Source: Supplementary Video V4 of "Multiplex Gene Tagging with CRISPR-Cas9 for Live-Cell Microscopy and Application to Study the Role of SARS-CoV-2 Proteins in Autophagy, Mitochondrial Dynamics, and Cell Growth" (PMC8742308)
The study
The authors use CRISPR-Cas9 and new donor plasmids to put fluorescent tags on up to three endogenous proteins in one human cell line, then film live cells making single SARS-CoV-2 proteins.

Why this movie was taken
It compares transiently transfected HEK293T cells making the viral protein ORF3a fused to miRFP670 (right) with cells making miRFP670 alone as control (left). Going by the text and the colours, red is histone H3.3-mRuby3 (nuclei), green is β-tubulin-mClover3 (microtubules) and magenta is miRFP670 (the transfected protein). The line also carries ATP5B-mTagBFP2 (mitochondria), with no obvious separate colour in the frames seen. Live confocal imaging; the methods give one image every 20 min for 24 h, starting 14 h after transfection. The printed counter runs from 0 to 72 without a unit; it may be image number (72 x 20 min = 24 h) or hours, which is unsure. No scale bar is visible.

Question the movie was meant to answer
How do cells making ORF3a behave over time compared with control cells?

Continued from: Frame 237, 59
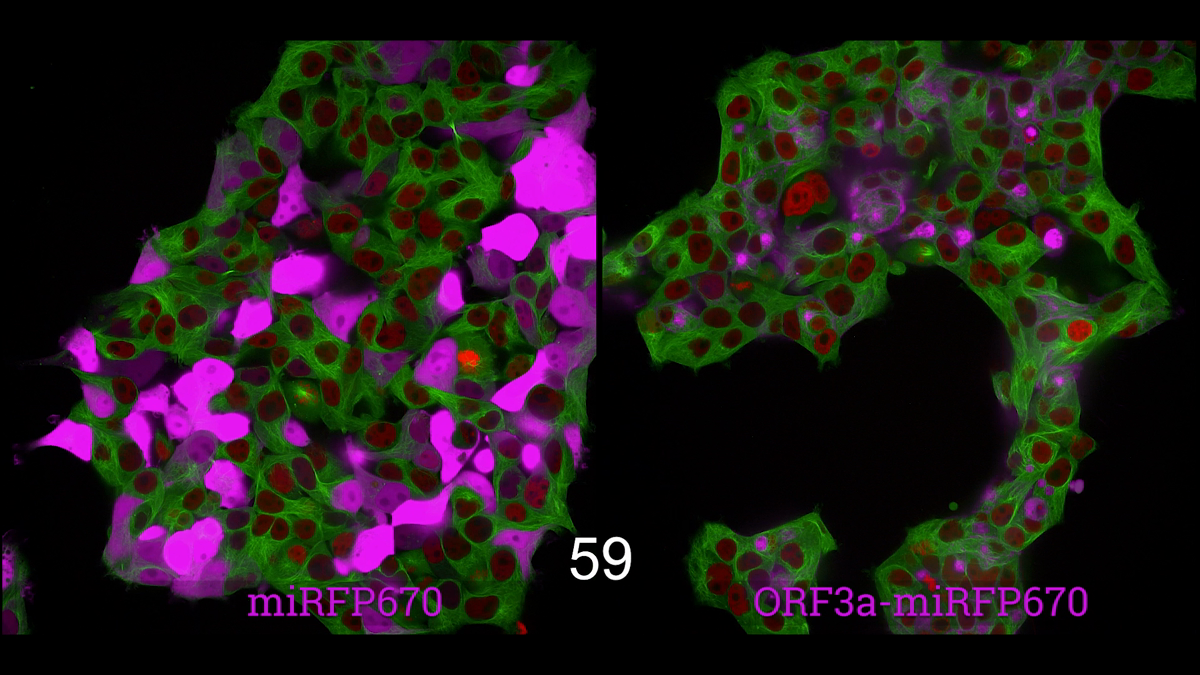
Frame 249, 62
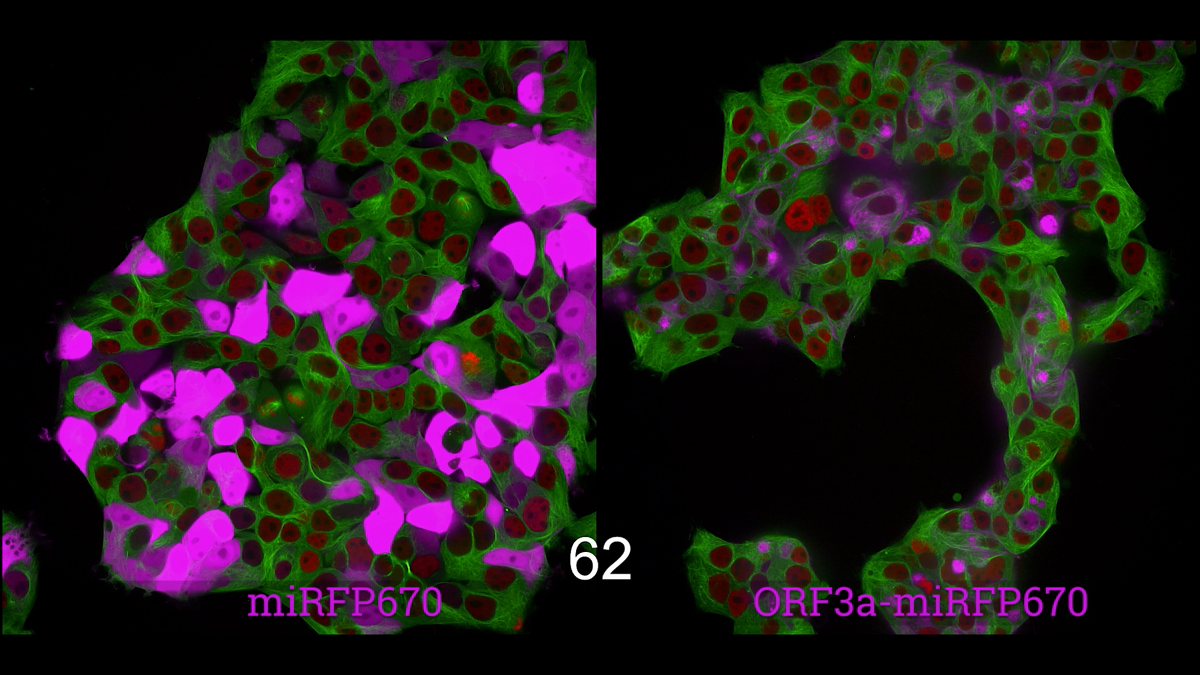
The control cell with intensely condensed chromatin is held in mitosis. It stays rounded from 58 to 62 while its chromosomes splay raggedly instead of forming a plate, so unattached chromosomes are probably keeping the spindle checkpoint on. Another interior cell shows a bright spindle at 60; by 62 two chromatin-and-microtubule figures sit side by side there, either separating daughters or a neighbour also in mitosis. The reporter-filled cell surrounds its guest again at 60–61, so my doubt about entosis was too strong. The guest's histone and tubulin then fade, which fits degradation or a focus change.

On the ORF3a side, the dome beside the binucleate cell shows textured signal around two dark nuclei, with a labelled border running between them. It is therefore probably at least two closely packed cells, with fusion protein on internal membranes and at their surfaces. The cell with the large perinuclear cluster is now small and rounded, a thin labelled rim enclosing both the cluster and its crescent nucleus, and the hole beside it enlarges as neighbours draw apart. The two patches of condensed chromatin beside foci persist without a spindle or division, though one is dimmer at 62, which fits dead remains better than mitosis. The small island retracts its points by 61–62, leaving the gap open.

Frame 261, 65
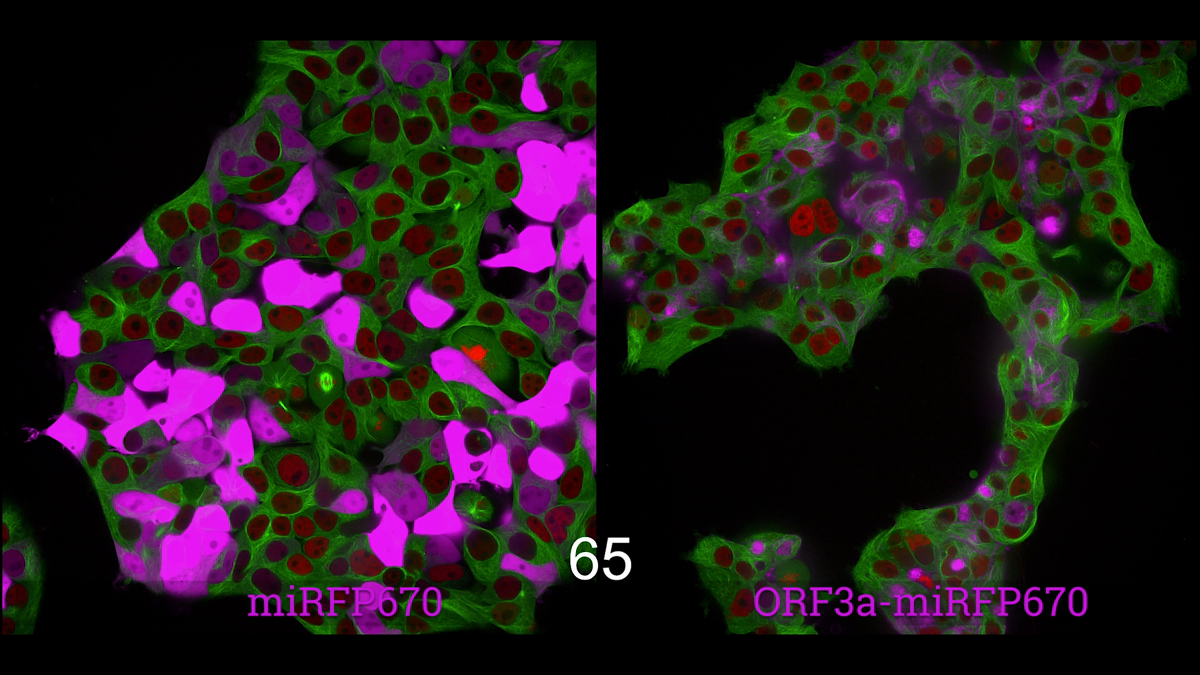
The control culture is completing several divisions while one cell stays stuck in mitosis. In two places, bright spindles at 62 give way to separated chromatin and, by 65, to short, intense tubulin bars or foci beside small nuclei. These are probably midbodies, so the paired figures at 62 now look more like neighbouring mitoses. A nearby cell has a fresh compact spindle. The delayed cell remains round with ragged, off-centre chromosomes and diffuse tubulin; no organised spindle is visible in this plane, fitting continued checkpoint arrest.

The enclosed guest cell shows a clear nucleus again at 64–65, so its earlier fading was probably a focus change rather than degradation; cell-in-cell enclosure remains plausible.

On the ORF3a side, the dome of packed cells still outlines its inner border, and its textured signal begins to gather into a bright patch by 64, so membranes labelled throughout one cell may be collecting near its nucleus. The small rounded cell keeps its cluster and dented nucleus. The hole beside it now contains dim, out-of-plane tubulin and a small round body, so it is not simply empty. Condensed, irregular chromatin still sits beside foci in the upper sheet and lower cord, unchanged in kind, suggesting dead remains. The central gap stays open.

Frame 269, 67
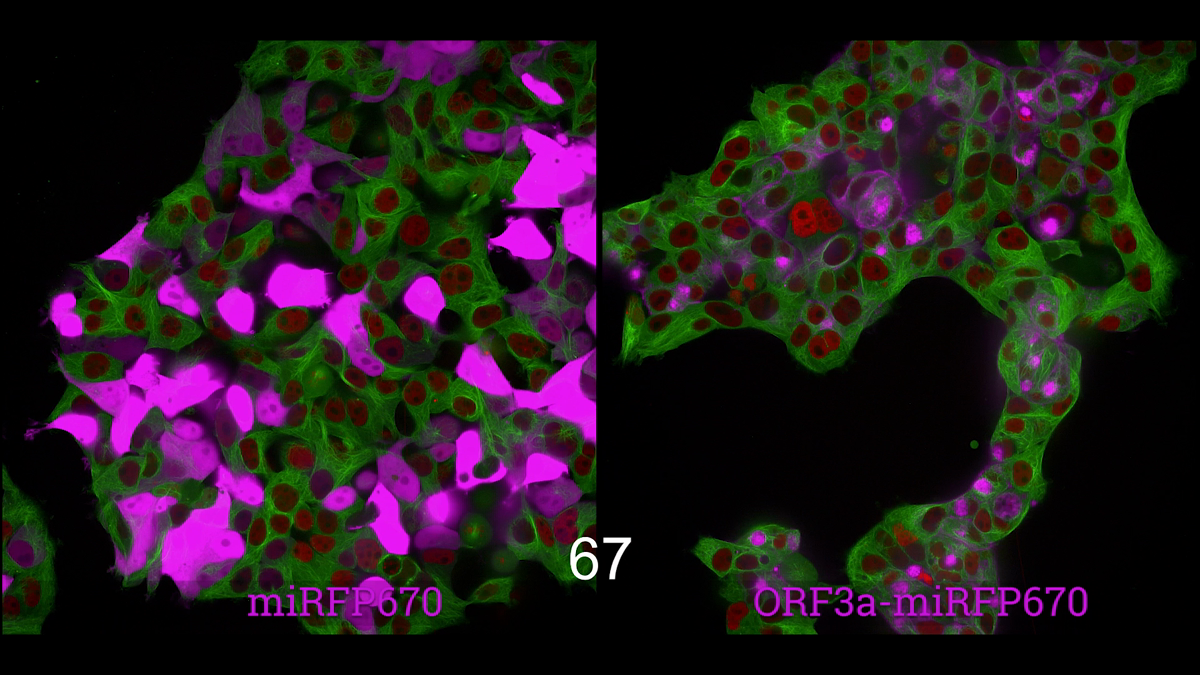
The control sheet's dividing cells drop out of view rather than clearly finishing mitosis. From 66 the plane probably lies nearer the substrate: fibrous microtubules sharpen in flat cells while the taller rounded ones blur. The cell with the compact spindle still looks round at 67, with faint chromatin and tubulin, so it is probably still in mitosis. The delayed cell's ragged chromosomes fade at 66 and leave only a trace by 67; it may have exited, died or simply lie above focus. The enclosed guest no longer shows a nucleus, and its reporter-filled host is open on one side again, so complete engulfment remains unproven.

On the ORF3a side, cells at the top of the right-hand cord bunch into a rounded knot as the cord below narrows. ORF3a-miRFP670 there resolves from textured signal into several bright foci, and the bright patch in the dome beside the binucleate cell also grows. Both fit endolysosomal clustering, though focus could contribute. The small rounded cell keeps its cluster and crescent nucleus; the body in the neighbouring hole is fainter but still there. The central gap stays open.

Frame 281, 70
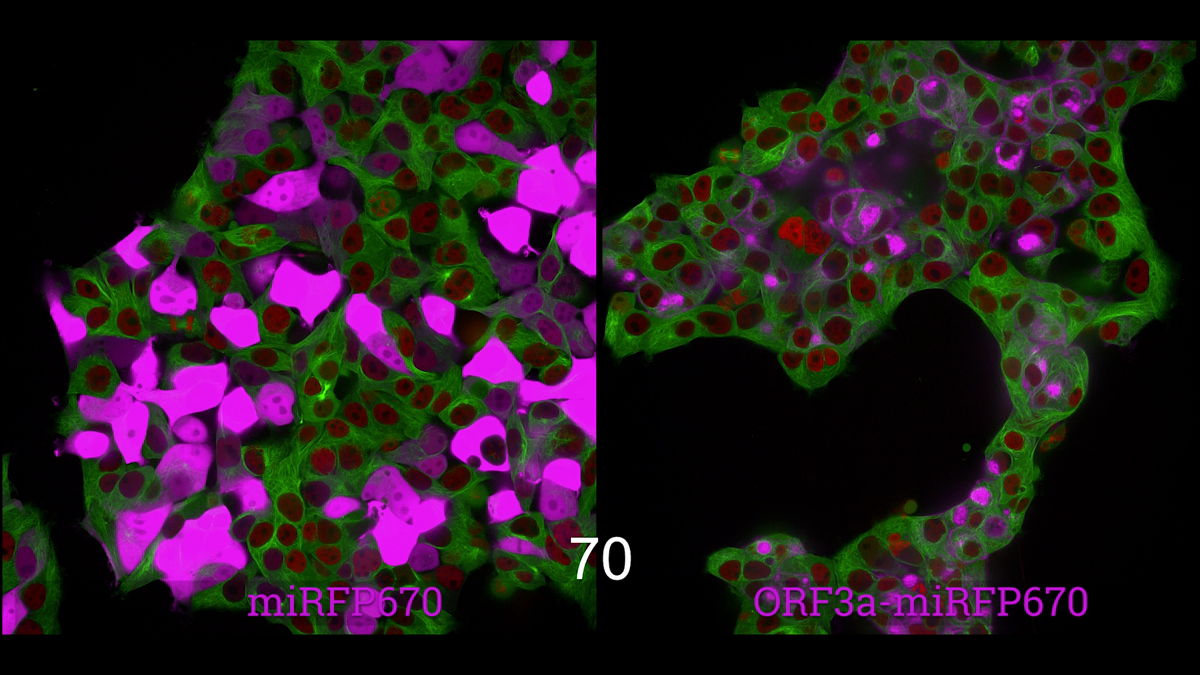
The control sheet completes a normal division. The rounded cell with the compact spindle was still in mitosis at 67; by 68 its chromatin has separated, and by 69–70 small nuclei flank a bright tubulin bar, probably the midbody. Passing from spindle to midbody in about two or three counts again fits 20-minute images. Near the sheet's left flank, another cell reaches apparent anaphase by 70. At 70 a blurred dome with histone and tubulin haze fills a hole near the delayed cell's last position; it may be that cell, still rounded above focus. The reporter-filled host closes around its guest again at 69–70. The guest's weak, speckled histone signal keeps entosis plausible, with degradation only one possibility.

On the ORF3a side, a cell on the upper rim rounds up with a spindle and chromatin by 69–70, so division continues there too. The knot in the right cord stays rounded around several bright foci. In the dome, what was textured signal is now a large compact cluster beside one nucleus, so labelled membranes seem to gather within a few images. The lower cord and small island spread together until they appear to meet, while the central gap remains. The binucleate cell keeps two intact nuclei with visible nucleoli and tubulin shut out, so it is still in interphase.

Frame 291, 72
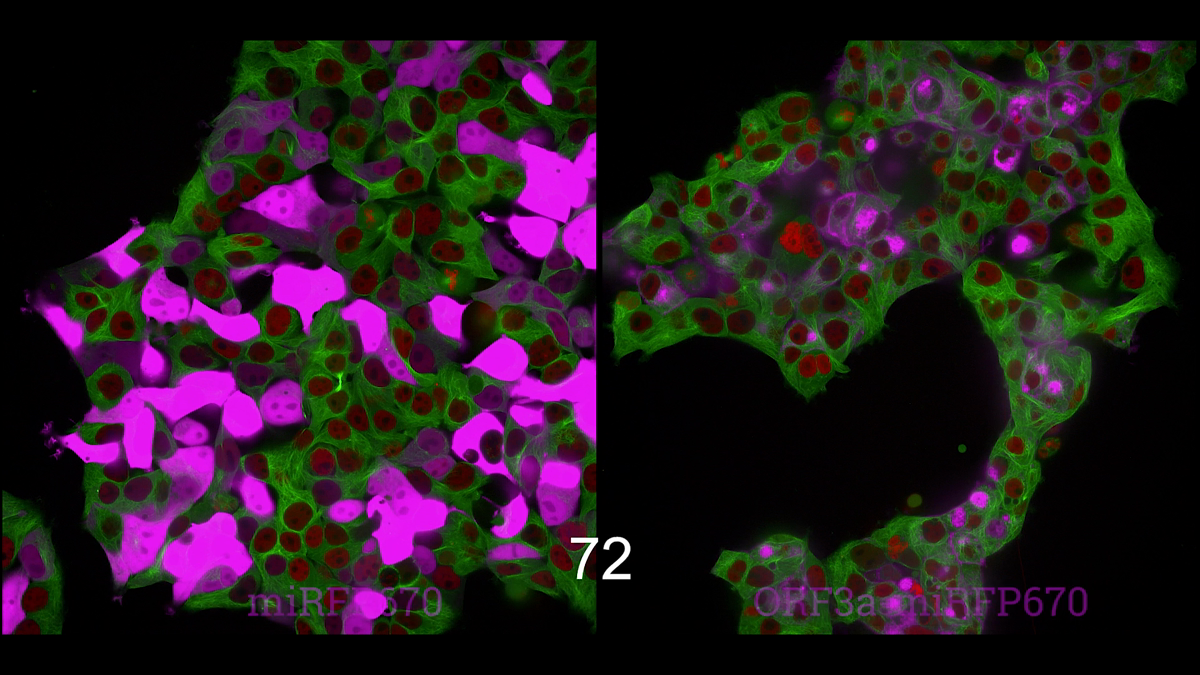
The control sheet sends at least two more cells into mitosis as the movie ends. At 70, one still has a nucleus flanked by bright tubulin foci, probably separating centrosomes, and its neighbour has thread-like condensing chromatin. By 71 both are rounded with compact chromosomes, one set still ragged and not yet aligned. The midbody bar persists between its daughters, so their final separation lags. One reporter-filled cell on the outer flank sheds small fragments, as edge cells there have done before, probably from retraction. Nothing visibly changes from 71 to 72, probably a held final image.

On the ORF3a side, the upper-rim mitotic cell now shows small chromatin masses, perhaps daughters, and another cell nearby rounds up with a spindle. The binucleate cell still has two lobed nuclei that exclude tubulin, so mitosis is not evident. Perinuclear clusters persist, including the large one denting its nucleus in the small rounded cell and the one in the dome. Condensed chromatin remains beside two foci, probably dead remains.

Overall, ORF3a visibly changes where the fusion protein sits, gathering it beside the nucleus and along cell borders. This culture has stopped expanding while the control has more than doubled its area, but division continues and only a few cells look dead.

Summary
HEK293T cells proliferate as adherent islands. Each cell rounds up to divide on a microtubule spindle, then respreads and rejoins its neighbours. The counter most likely numbers 20-minute images: 72 images make 24 h, and ordinary mitoses last two to four counts. In the control, cords thickened by 29 and merged into one broad sheet by about 45, and cell cover rose from 34% to 79% of the view, probably through spreading, migration and division. Free miRFP670 filled more and more cells, including their nuclei. At 52–55 a faintly positive control cell reached apparent anaphase, so carrying the reporter need not block mitosis.

ORF3a-miRFP670 stayed dimmer overall. It formed one compact focus at 0, about eight by 15–21, twenty by 30–42 and over forty by 69, and it also outlined some cells. Work in HEK293 cells places ORF3a at the plasma membrane and partly in endosomes and lysosomes (PMC9910834), which fits. Spindles kept forming, including at 47–49 and 69–72. Cover rose from 47% to 57% by 21–24, slipped to 50% by 48–54 and ended near 52%. The right cord narrowed as it shifted inward, so the gap shrank but never closed.

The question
The movie answers the question partly. ORF3a clearly changes where the fusion protein sits: compare focal, border-marking or textured ORF3a-miRFP670 with cell-filling miRFP670 at 29, 55, 65 and 72. Most expressing cells remain attached with spread microtubules. The ORF3a-side culture stops expanding after about 24 while the control keeps spreading, but starting layouts differed, most of the right cord shows little fusion protein even at the end, and there is one field per condition.

Three small ORF3a-positive spots carried compact or fragmented bright chromatin without a spindle (36–44, and two from about 58), so a few cells probably died. ORF3a can cause apoptosis in HEK293T cells (PMC7301057), but bright remains also occur in the control, and the culture never resembles the staurosporine-killed one in the paper's Video V1. Autophagy cannot be read from these markers; in the companion Video V3 the p62 signal about doubles with ORF3a and barely changes in its control, as blocked autophagy would predict. Tracking expressing and non-expressing cells across many fields would be needed.

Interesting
First, a binucleate control cell entered mitosis at 13–15 and stayed rounded, with scattered chromosomes, until about 27, roughly four hours. A second control cell held a several-armed spindle at 25–28 and left a cluster of small nuclei. Extra centrosomes probably produced multipolar spindles and, in the first cell, a checkpoint delay. I am confident of the delay, moderately so of the cause. Centrosome labelling and z-stacks would test it.

Second, a reporter-filled control cell repeatedly surrounded the same non-expressing neighbour from about 35 to 70, some 12 hours. This could be entosis or partial wrapping seen in one plane; confidence is low to moderate. Three-dimensional imaging, LAMP1 labelling and ROCK inhibition would separate these.

Third, ORF3a-miRFP670 gathers into large clusters that deform the nucleus. In one cell the cluster tripled in area between 41 and 46, dented the nucleus into a crescent, and the cell later lost its spread shape (57–62); in a dome of packed cells, textured signal became a compact cluster between 62 and 70. Endolysosomes may be swelling or clustering, though focus shifts contribute. Confidence in a membrane cluster is moderate, in its identity low. LAMP1 and Rab7 colocalisation, with an ORF3a mutant unable to bind VPS39, would test it.

